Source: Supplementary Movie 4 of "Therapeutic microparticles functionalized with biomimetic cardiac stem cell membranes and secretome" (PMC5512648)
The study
The authors make polymer (PLGA) microparticles loaded with medium conditioned by human cardiac stem cells, then cloak them with membrane fragments from the same cells. These cell-mimicking microparticles (CMMPs) are made about the size of the real stem cells. They are tested on cultured heart muscle cells and in a mouse model of heart attack.

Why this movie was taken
It is part of the in vitro tests of how CMMPs and heart muscle cells interact. CMMPs are co-cultured with attached neonatal rat cardiomyocytes and followed by time-lapse imaging. The file is a single greyscale transmitted-light panel with no fluorescent marker visible, 65 frames. No clock, scale bar or labels are visible in the frames supplied, and the frame interval is not stated. Several round objects of different sizes are in view; nothing in the frames marks which are CMMPs, so this is unsure. No untreated or uncloaked control is shown in this file.

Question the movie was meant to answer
How do CMMPs behave over time relative to the attached cardiomyocytes: do they change position or not, and in what way?

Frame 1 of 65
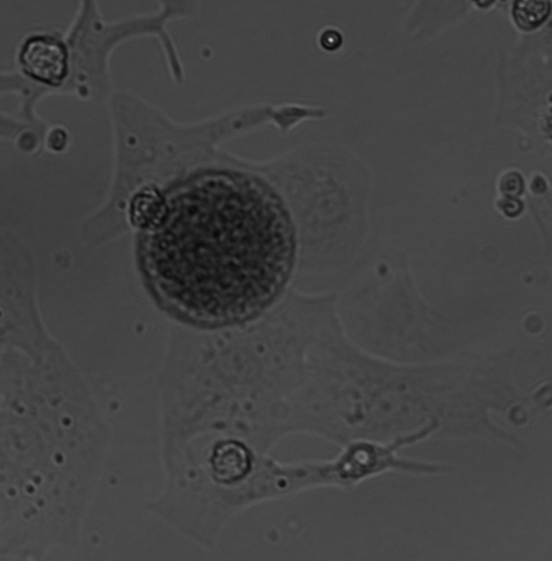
Neonatal rat heart muscle cells lie spread and thin on the dish, sharing it with round bodies that probably include the cell-mimicking microparticles. In culture, such cardiomyocytes grip the substrate through integrin adhesions, extend lamellae and processes, and often beat spontaneously. Primary preparations also usually carry some fibroblasts, which cannot be told apart here without a marker.

A CMMP has a PLGA core that releases stem-cell secreted factors and a cloak of stem-cell membrane, whose surface proteins could bind neighbouring cells. It has no cytoskeleton or metabolism, so any displacement must come from outside: drift, or pulling and pushing by the cells it touches. The movie probes whether contact leads to stable attachment, carrying or release.

At the start, the cells look well attached, with broad flat margins, granular cytoplasm and several slender branched processes. The large, dense, granular sphere resting over or against several of these margins is the strongest CMMP candidate, its darkness fitting a thick scattering polymer, though a compact cell aggregate could look similar. The smaller textured bodies, one touching the sphere, may be particles or rounded, perhaps dying, cells. Overlap in this projection shows proximity, not binding; only later frames can test that.

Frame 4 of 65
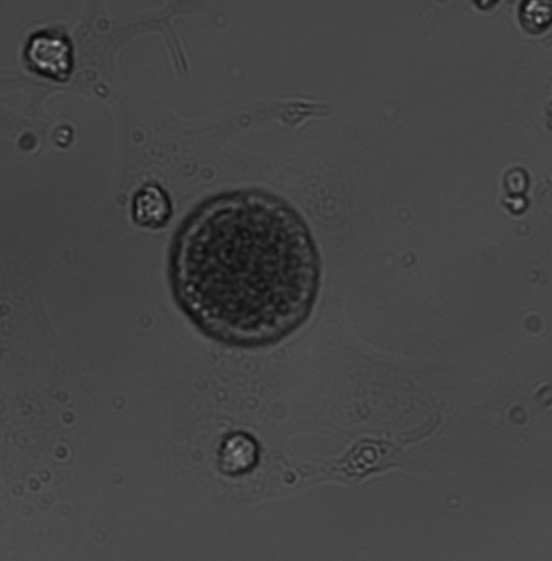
The large sphere, our strongest CMMP candidate, is loosely held: it slides across the cell layer and parts from the small rounded body it overlapped. That body barely moves with respect to its neighbours, so the sphere does the leaving, slowly at first and then faster, with a clear gap opening by the latest frame. It heads over the spread cell between it and the rounded body below. Their earlier overlap was therefore not a durable bond, and may only have been two objects at different heights.

The force is uncertain. Medium flow or settling could roll an unanchored particle, and a small free body elsewhere also drifts out of view, though in another direction. A cell beneath could instead be pulling the sphere through its membrane cloak, but no process visibly grips it. The spread cells fade mainly because focus has shifted, so this is not evidence of retraction; their recognisable processes stay in place.

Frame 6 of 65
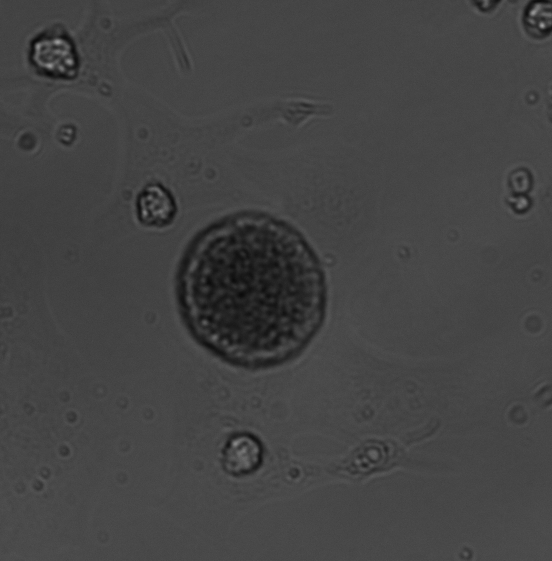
The sphere keeps moving as an unanchored body, parting further from the rounded body it once overlapped and approaching the one on the far side of the spread cell. Most of this travel comes in the first half of the interval, and the sphere then slows. The other rounded bodies and spread cells share only a small common shift, probably stage drift.

The sphere also turns as it goes: the bright grains and flattened facet on its rim swing round together by roughly 15–20 degrees, keeping their spacing, so it turns as a rigid body. A turn in the plane of the dish suggests an off-centre force, such as drag from a one-sided contact or a cell tugging one side through the cloak; uneven flow could also do it. Plain rolling would instead carry grains across its face.

No cell process visibly reaches for the sphere, so active transport remains a guess. Slowing could mean growing contact or a fading current.

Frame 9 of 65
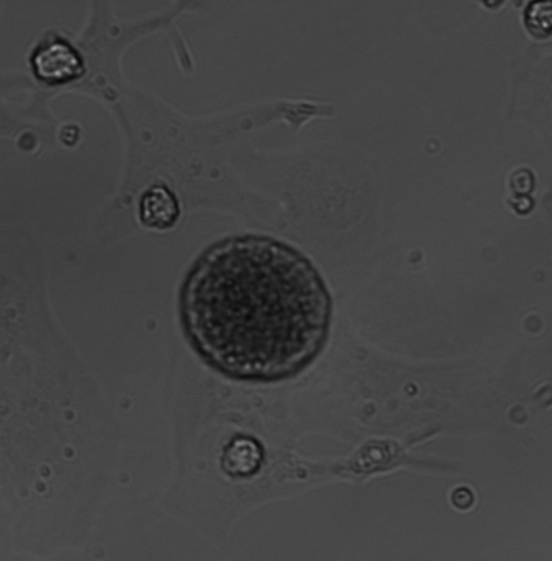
The sphere keeps gliding over the spread cell toward the rounded body beyond it, now at a fairly even pace, so the earlier slowing did not mark firm attachment. It also turns as one piece: its rim grains and flat facet swing round by about 30 degrees, more than in the last interval. A steady glide with accumulating turn suggests one-sided contact with the cell layer. Slow traction from the cell below would fit, but so would a gentle current against frictional drag. Small floating bodies meanwhile appear and vanish between frames, as expected in free medium.

The branched cell near the farthest rounded body seems to be remodelling: that body and granules along the cell's margin shift together slightly more than their neighbours, so it may ride on the cell. The sphere is over three times wider than the rounded bodies, although CMMPs were made cell-sized. Even so, the study's companion film of CMMPs rolling on cardiomyocytes shows a large grainy sphere of this kind doing the turning, and rounded bodies like these also lie beside the control particles. The sphere therefore remains the better candidate, and the smaller bodies are probably rounded cells.

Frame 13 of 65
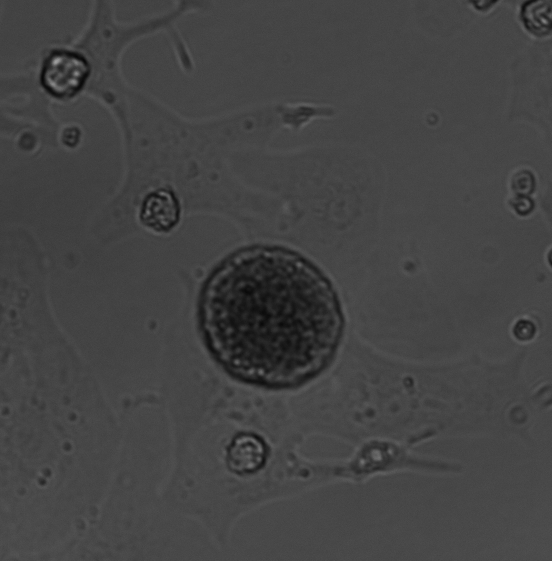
The sphere still glides over the cell layer, but its turning reverses and then stops. The rim grains and pointed edge, which had swung steadily one way, rock back by about 10 degrees up to frame 11 and then hold their orientation while the sphere moves on. A steady current dragging on one fixed contact would not turn it back, so its contacts with the layer, or a pull from the cell below, have probably changed. Its path now slants past the nearby rounded body, toward the neighbouring spread cell's margin, which does not visibly advance to meet it.

The rounded body beside the branched cell moves about as far, steadily inward along that cell, and its outline turns from diamond-like to squarer. Granules in the cell shift much less, so it is not simply riding on the cell, as suggested earlier. It could be a membrane-cloaked particle pulled along the cell surface or a rounded cell crawling by itself. A small body newly arrived near the paired bodies stays put over the last two frames, so a strong uniform current is less likely.

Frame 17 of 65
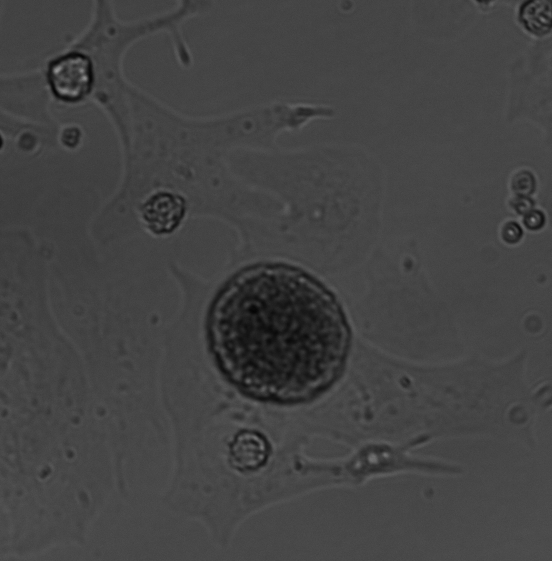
The sphere now slides without turning: its rim grains, pointed edge and inner dark spot keep their orientation while it covers a fairly even distance each frame. It is neither rolling nor pivoting, so its contact with the layer probably spreads over several sites, or drag on it is balanced. The gap to the rounded body ahead has nearly halved, mostly through the sphere's approach, and its leading flank nears the neighbouring cell's margin. Two small bodies meanwhile move the opposite way and gather beside the pair, so one uniform current is an unlikely driver. One had sat still for several frames before jumping away, so its earlier rest did not mean anchorage.

The rounded body nearest the sphere's starting side becomes more lobed, and the one beside the branched cell again changes outline while inching inward. Blebbing or crawling cells would fit better than rigid polymer, though a tumbling particle could also change its profile.

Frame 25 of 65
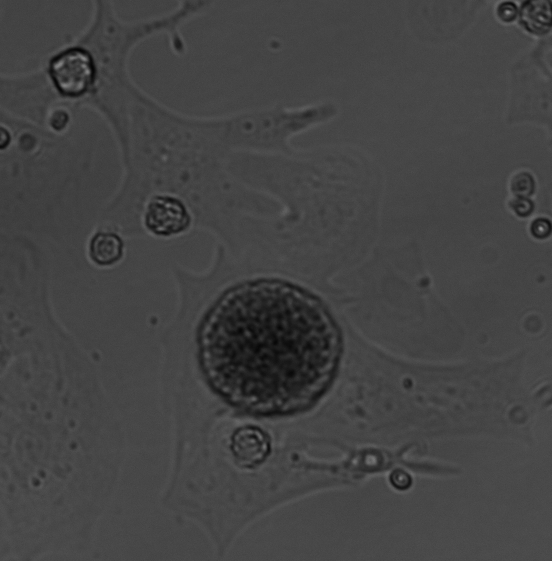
The sphere is still mobile, and its steady slide breaks down: it advances with a slight drift toward the neighbouring cell, then after about frame 22 swings sideways the other way. The lower rounded body barely shifts, so this is not stage drift. The sphere's inner dark spot and pointed edge, steady until then, fade with the reversal. It may be rolling out of plane after a contact gave way, although a focus change could add to this. Fine strands beside its trailing flank are probably cell-edge fibres of the neighbouring cell, though adhesive tethers cannot be excluded. The gap to the rounded body ahead is down to about a third, almost wholly through the sphere's approach.

A thin granular sheet, probably a spreading or passing cell, covers the bare bay beside the branched cell from about frame 18 and is gone by frame 24. As it clears, a larger textured body that had rested near the field's edge crosses to the first rounded body and slows, so a cell may have helped to move it. Small free bodies still travel in conflicting directions, and one comes to rest beside the spindle-shaped cell: loose encounters, not proven binding. The branched cell, meanwhile, shortens one side process, so the attached cells are actively remodelling.

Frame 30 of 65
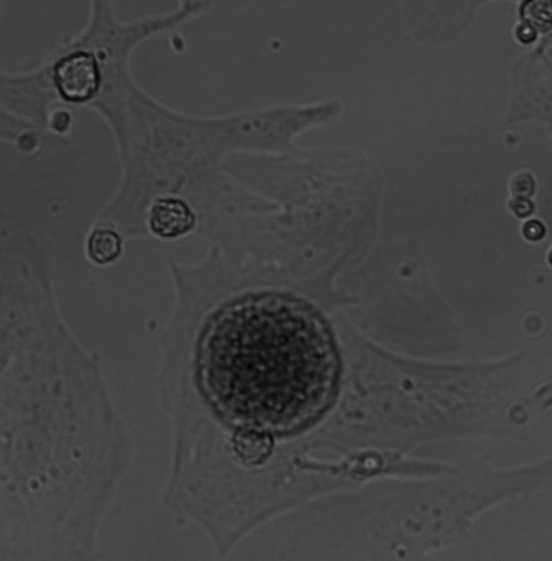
The sphere completes its approach and now overhangs the rounded body ahead of it, turning as it comes. It advances in small steps along its earlier heading, so the sideways swing did not persist, and its grains swing by about 30 degrees in the plane of the dish, again suggesting off-centre drag or traction. The outlines meet at about frame 27 and then overlap, while the rounded body stays almost in place and keeps its shape. A sphere this large is widest well above the dish, so its flank can project over a low neighbour before the two touch. The overlap is therefore no proof of contact, pushing or membrane-mediated binding.

A cell migrates into view beside the spindle-shaped cell: its thin front spreads in at frames 26 and 27, and its granular body follows by frames 28 to 30. Some cells here are thus crawling far faster than the settled layer remodels. The free body that had rested beside the spindle cell has already left, so that encounter was transient. The spindle cell loses its short side branch by about frame 27, probably by retracting it, which leaves a simpler bipolar shape; otherwise the passing cell does not visibly displace it.

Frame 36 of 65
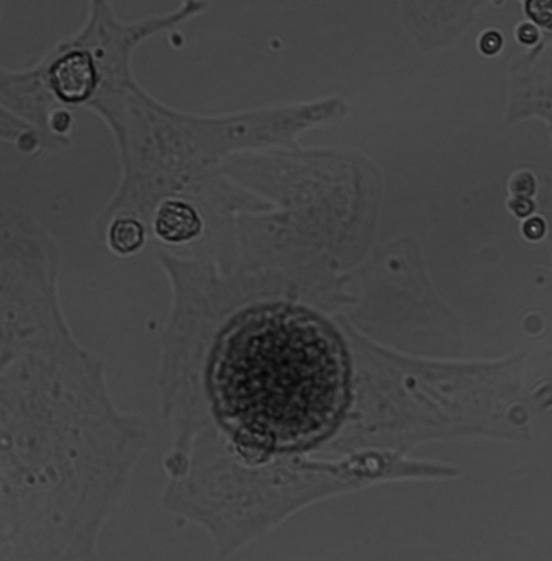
The sphere presses further over the rounded body without displacing it, and contact now looks more likely. It first creeps along its heading, then shifts sideways from about frame 33 to 35, and advances again at the end. As it shifts it turns back by about 20 degrees, the opposite way to its approach. Two rigid balls of these sizes on one flat surface would touch at roughly this overlap, so an anchored body could have deflected and turned it. However, the sphere also swung sideways earlier with nothing there, and a flattened body or a raised sphere could still leave a gap. Neither outcome shows membrane-mediated binding.

The smaller body of the upper pair moves along the cell margin in two steps and more than halves the gap to its partner, probably by crawling or being carried by the cell.

The migrating cell beside the spindle cell moves on: its granular body leaves first, its curved trailing edge passes at frames 31 and 32, and it is gone by about frame 34. It visited rather than settled, and the spindle cell and the settled margins around it stay in place. A free body passes the small cluster and leaves, another transient encounter.

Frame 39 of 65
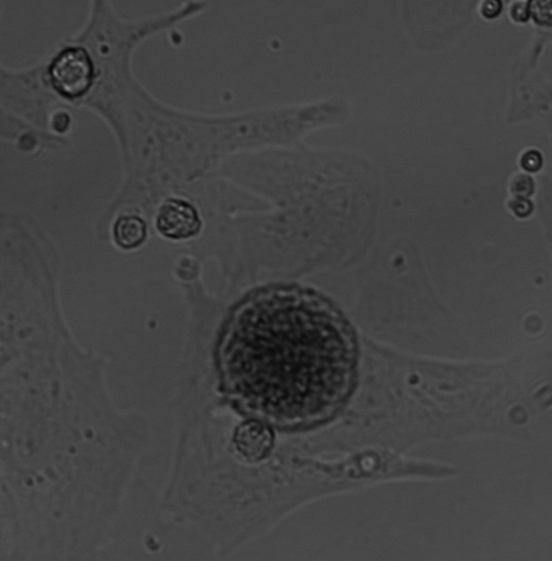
The sphere reverses and backs off the rounded body, so their overlap was not lasting adhesion. It wavers sideways at frame 37, then withdraws faster through frames 38 and 39, until the outlines barely overlap. The rounded body keeps its shape and place apart from a small shift, so it was neither captured nor dragged. The sphere's internal texture changes, and a dark knob appears on its rim beside the rounded body. It may be rolling out of plane, although focus could contribute.

Several free bodies move in roughly the same direction, including one that passes around the small paired bodies to their far side. A local current is therefore more plausible here than before. However, the outer margin of the cell beneath the sphere also shifts inward at frame 39, just as the sphere takes its largest step. Retraction of that cell could be carrying it, but coincidence does not show traction.

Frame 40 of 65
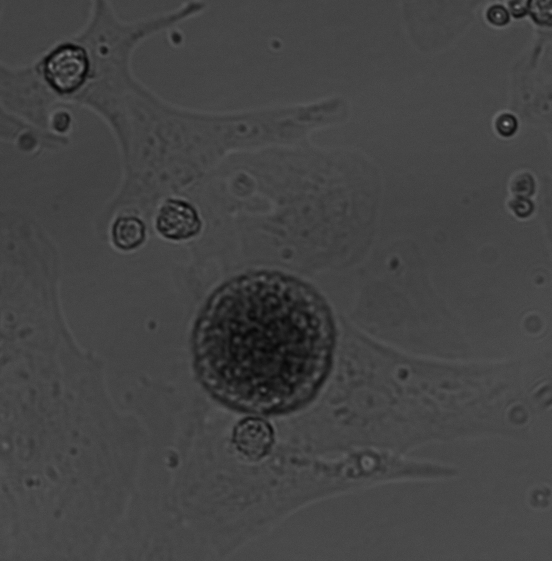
The sphere breaks away from the rounded body: it shifts by about a fifth of its own diameter in one interval, and their outlines no longer overlap. The rounded body keeps its shape and nearly its place, with no visible tether or recoil, so any contact was weak. The sphere's grain pattern changes completely within this one step, which fits rolling out of plane, though a focus change could contribute. The dark knob is no longer seen, but the sphere now covers the place where it lay, so its loss says little; it may have been a granule of the cell layer.

The sphere now heads outward, over the side where the underlying cell's margin was drawing inward. That margin and its narrow process have become hard to trace, probably through retraction or lost contrast. Movement against it weakens my suggestion that this retraction carries the sphere. A dark granule over the cell's other side shifts the same way, but less, and one small body leaves its cluster of three in a broadly similar direction while its two partners stay. A local current acting on loosely held bodies fits best, though hidden traction by the cell remains possible.

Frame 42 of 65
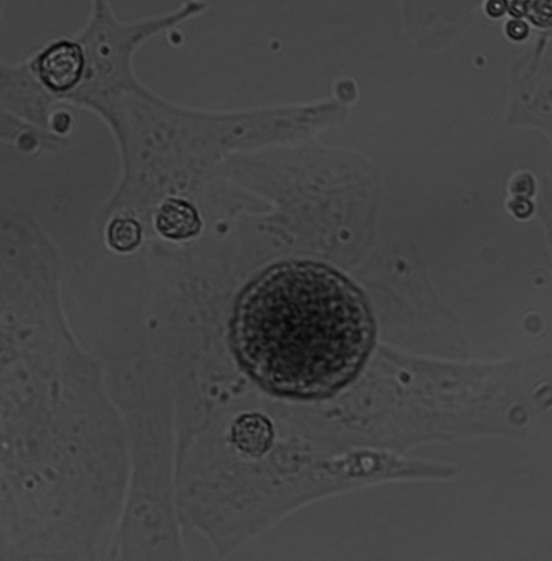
The sphere is now free of the rounded body and travels across the cell layer in uneven steps. It first moves obliquely away, opening a clear gap, then turns toward the neighbouring spread cell and covers about a fifth of its diameter in one interval, until its leading flank overlaps that cell's margin. The rounded body shifts only slightly and keeps its shape, so no lasting bond held the two. The sphere's grain pattern changes again, consistent with rolling. Dark granules exposed behind its trailing flank stay put, so they probably belong to the cell layer.

An unfocused free body also speeds up in the second interval, in a partly similar direction, which supports a local current, while the body that left its cluster heads elsewhere and stops beside the group at the field's edge. Any flow is therefore uneven.

The body on the branched cell reverses outward, and the smaller member of the upper pair edges back from its partner. Such independent reversals fit crawling or cell-driven movement. Straight cell margins sharpen near the rounded body, through remodelling or focus.

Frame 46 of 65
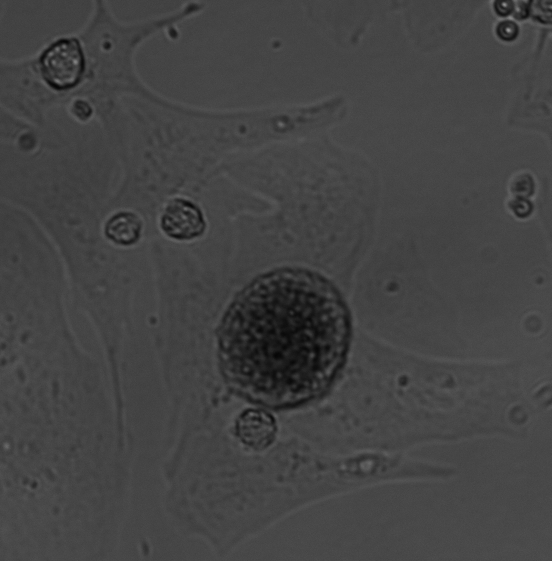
The sphere reverses again, drawing back from the neighbouring spread cell and returning to the rounded body it had just left, so neither encounter held it. It slides sideways fastest up to frame 44, then slants toward the rounded body and slows as their outlines meet at frame 46. The rounded body begins moving slightly toward the sphere around frame 44, before the outlines meet, so it is not being pushed; it is probably crawling or being carried by the cell beneath. The sphere's grains change beyond recognition up to frame 44, which fits rolling out of plane. After that the same grains stay in view and swing by nearly 30 degrees, so it pivots in the plane of the dish. Its outline looks more oval, as an irregular body would when rolled, although deformation is possible.

Beside the branched cell, a thin sheet, probably the front of a spreading or passing cell, advances into the bare bay by frame 46. A small dark body at the bay's edge, still until then, shifts with it, which suggests that the sheet pushes or carries it. Traction by the cell layer or local flow could likewise act on the sphere. A small bright body appears on the branched cell's long process at frame 44 and stays nearby, consistent with settling or weak adhesion, not proven binding.

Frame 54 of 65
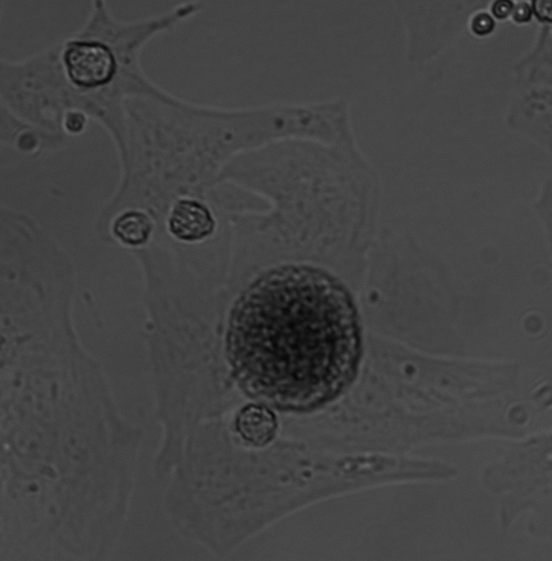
The clearest sign yet of cell-driven transport comes from a migrating cell, not from the sphere. A cell enters beyond the branched cell's long process behind a broad, thin front at frames 47 and 48; its granular body follows at 49 as the front nears the small pair. The pair, still until then, is overrun by the front at frame 50, turns over, and travels just ahead of the granular body through 51 and 52. Cell and pair are gone by 53. The cell very probably carried them on its front, although local flow cannot be excluded. Crawling amoebae are known to carry microparticles by nonspecific adhesion (PMC6364505). The thin sheet beside the branched cell also withdraws by about frame 50, leaving the small dark body displaced.

The sphere, by contrast, nearly settles. It creeps less than a tenth of its diameter, yet pivots slowly by nearly 20 degrees with its grain pattern preserved. Its outline only just overlaps the rounded body's, too little for rigid balls of these sizes to touch, so contact is doubtful. The rounded body barely moves.

The body on the branched cell reverses inward again and becomes boxier, while that cell's long process broadens into an angular end, consistent with renewed spreading.

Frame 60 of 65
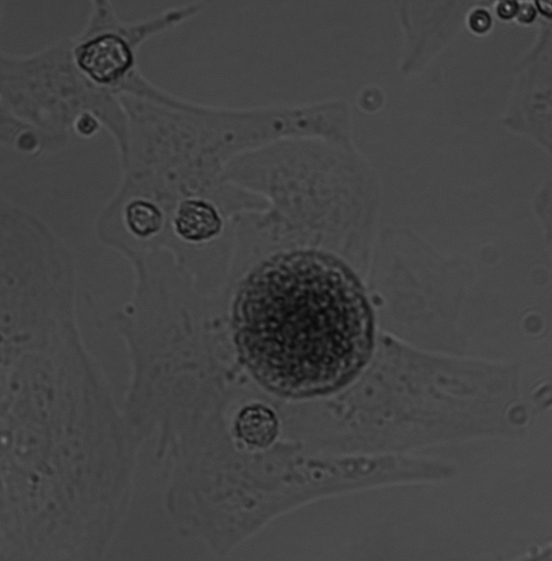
The sphere comes off the rounded body again, so their longer overlap was not durable binding. It creeps away in small, fairly even steps: the outlines overlap until about frame 55 and a widening gap shows from frame 57, with net travel of about an eighth of its diameter. The rounded body stays put, with no visible tether. The sphere keeps turning slowly in the plane of the dish, by roughly 15 degrees with most of its grains still recognisable, so it pivots as it slides, with little sign of fast rolling. Such a slow, steady pivot fits persistent off-centre drag or traction.

The body on the branched cell, the small dark one near it and the upper pair also shift, partly in the sphere's direction but by different amounts, while other granules hold still. That excludes stage drift, and fits local flow or separate cell-driven movements.

The underlying cell's far margin spreads outward with a dark granule, away from the sphere, so that advancing edge is not dragging it. A granule in the neighbouring cell travels toward the sphere, possibly by intracellular transport. The branched cell's long process keeps its angular end and its length, so its renewed spreading has been held.

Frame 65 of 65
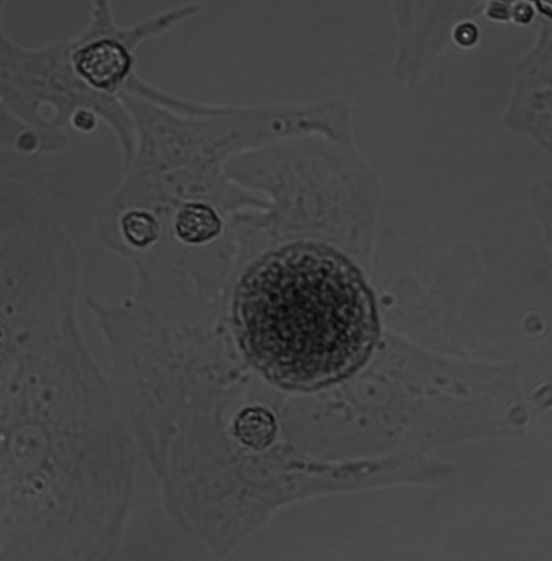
The sphere, our strongest CMMP candidate, ends the movie nearly at rest over the cell layer. It creeps about a twentieth of its diameter further from the rounded body until frame 62 or 63, then stops; its slow pivot, about 10 degrees more, stops at the same time. Sliding and turning therefore probably shared one cause that faded together. Earlier pauses were temporary, so this is not proof of attachment.

The smaller body of the upper pair moves the other way, mostly in the first interval, and a small free body leaves its cluster in the last one. Separate local forces fit this better than one shared current. The underlying cell's far margin spreads on toward the next cell, narrowing the bare gap, while the sphere does not follow. The branched cell's long process keeps its length.

Overall, the sphere moves, turns and reverses without lasting capture. Whether cells or fluid drive it remains unresolved, and so, without a marker in this film, does its identity.

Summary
The attached cells, probably mainly cardiomyocytes with some fibroblasts, form a thin, remodelling layer. The large sphere, our strongest CMMP candidate, travels loosely over it. A PLGA particle has no motor, so fluid or cells must move it.

From frames 1 to 36 the sphere crosses about one diameter, leaving one rounded body and overlapping another from about frame 27. It turns about 45 degrees one way (frames 4–9), rocks back by about 10 (9–11), then slides almost without turning until about frame 22. It turns again during its approach (25–30) and partly back when pressed over the rounded body (33–36). It backs off at frames 37–40, approaches the neighbouring cell by frame 42, returns to the rounded body by frame 46 and stays close until about frame 54. Its surface pattern is lost at 39–40 and 42–44, which fits rolling. From 46 to 63 it pivots slowly by about 40 degrees while hardly travelling, separates, and then comes almost to rest.

Meanwhile the spindle-shaped cell loses its side branch (by about frame 27). One migrating cell passes beside it (26–33), and another carries off two small bodies (47–53).

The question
The movie answers this partly. If the sphere is a CMMP, it does change position: it slides, turns, rolls and reverses, and its encounters with other bodies do not last. Frames 1–13 show departure and turning, 27–36 overlap, 37–42 reversal and release, and 57–65 separation and slowing. It stays over the cell layer, but overlap in projection does not show membrane-mediated binding.

The movie does not establish cause: cell traction, local flow and weak adhesion all remain possible. The turn reverses without any visible collision at frames 9–11, which argues against one steady current but does not prove traction. Identity is inferred. The sphere is over three times wider than the rounded bodies, although CMMPs were made cell-sized, but the companion films titled as showing CMMPs contain the same kind of large grainy sphere. Smaller rounded bodies also accompany the control particles, so they are probably rounded cells. Without a marker, a time scale or an uncloaked control filmed this way, the cloak's role cannot be judged.

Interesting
1. The small pair sits still until a migrating cell's thin front reaches it, turns over at frame 50, rides just ahead of the cell body and is gone by frame 53. Another thin sheet crosses the bay beside the branched cell at about frames 44–49 and displaces a small dark body. Crawling amoebae carry microparticles as cargo (PMC6364505), so motile heart-derived cells may redistribute particles or debris too. I am fairly confident of carriage for the pair, less for the dark body. Labelled cloaked and uncloaked particles, with cell-free and flow controls, would test it.

2. The rounded body on the branched cell reverses direction repeatedly and ends larger and more angular at frame 65. It may be a live cell crawling and starting to spread rather than a particle. I am fairly sure of the shape change, but not of its identity; a tumbling particle or focus could contribute. Labelled PLGA, a viability dye and an actin reporter would separate these.

3. The spindle-shaped cell changes from branched at frame 1 to bipolar by about frame 27, and its raised body looks flatter by frame 65. This may be branch retraction followed by spreading. I am confident of branch loss, less of flattening. Actin and cardiac troponin imaging with z-stacks, with and without CMMPs, would show the cell type, its height and any particle effect.

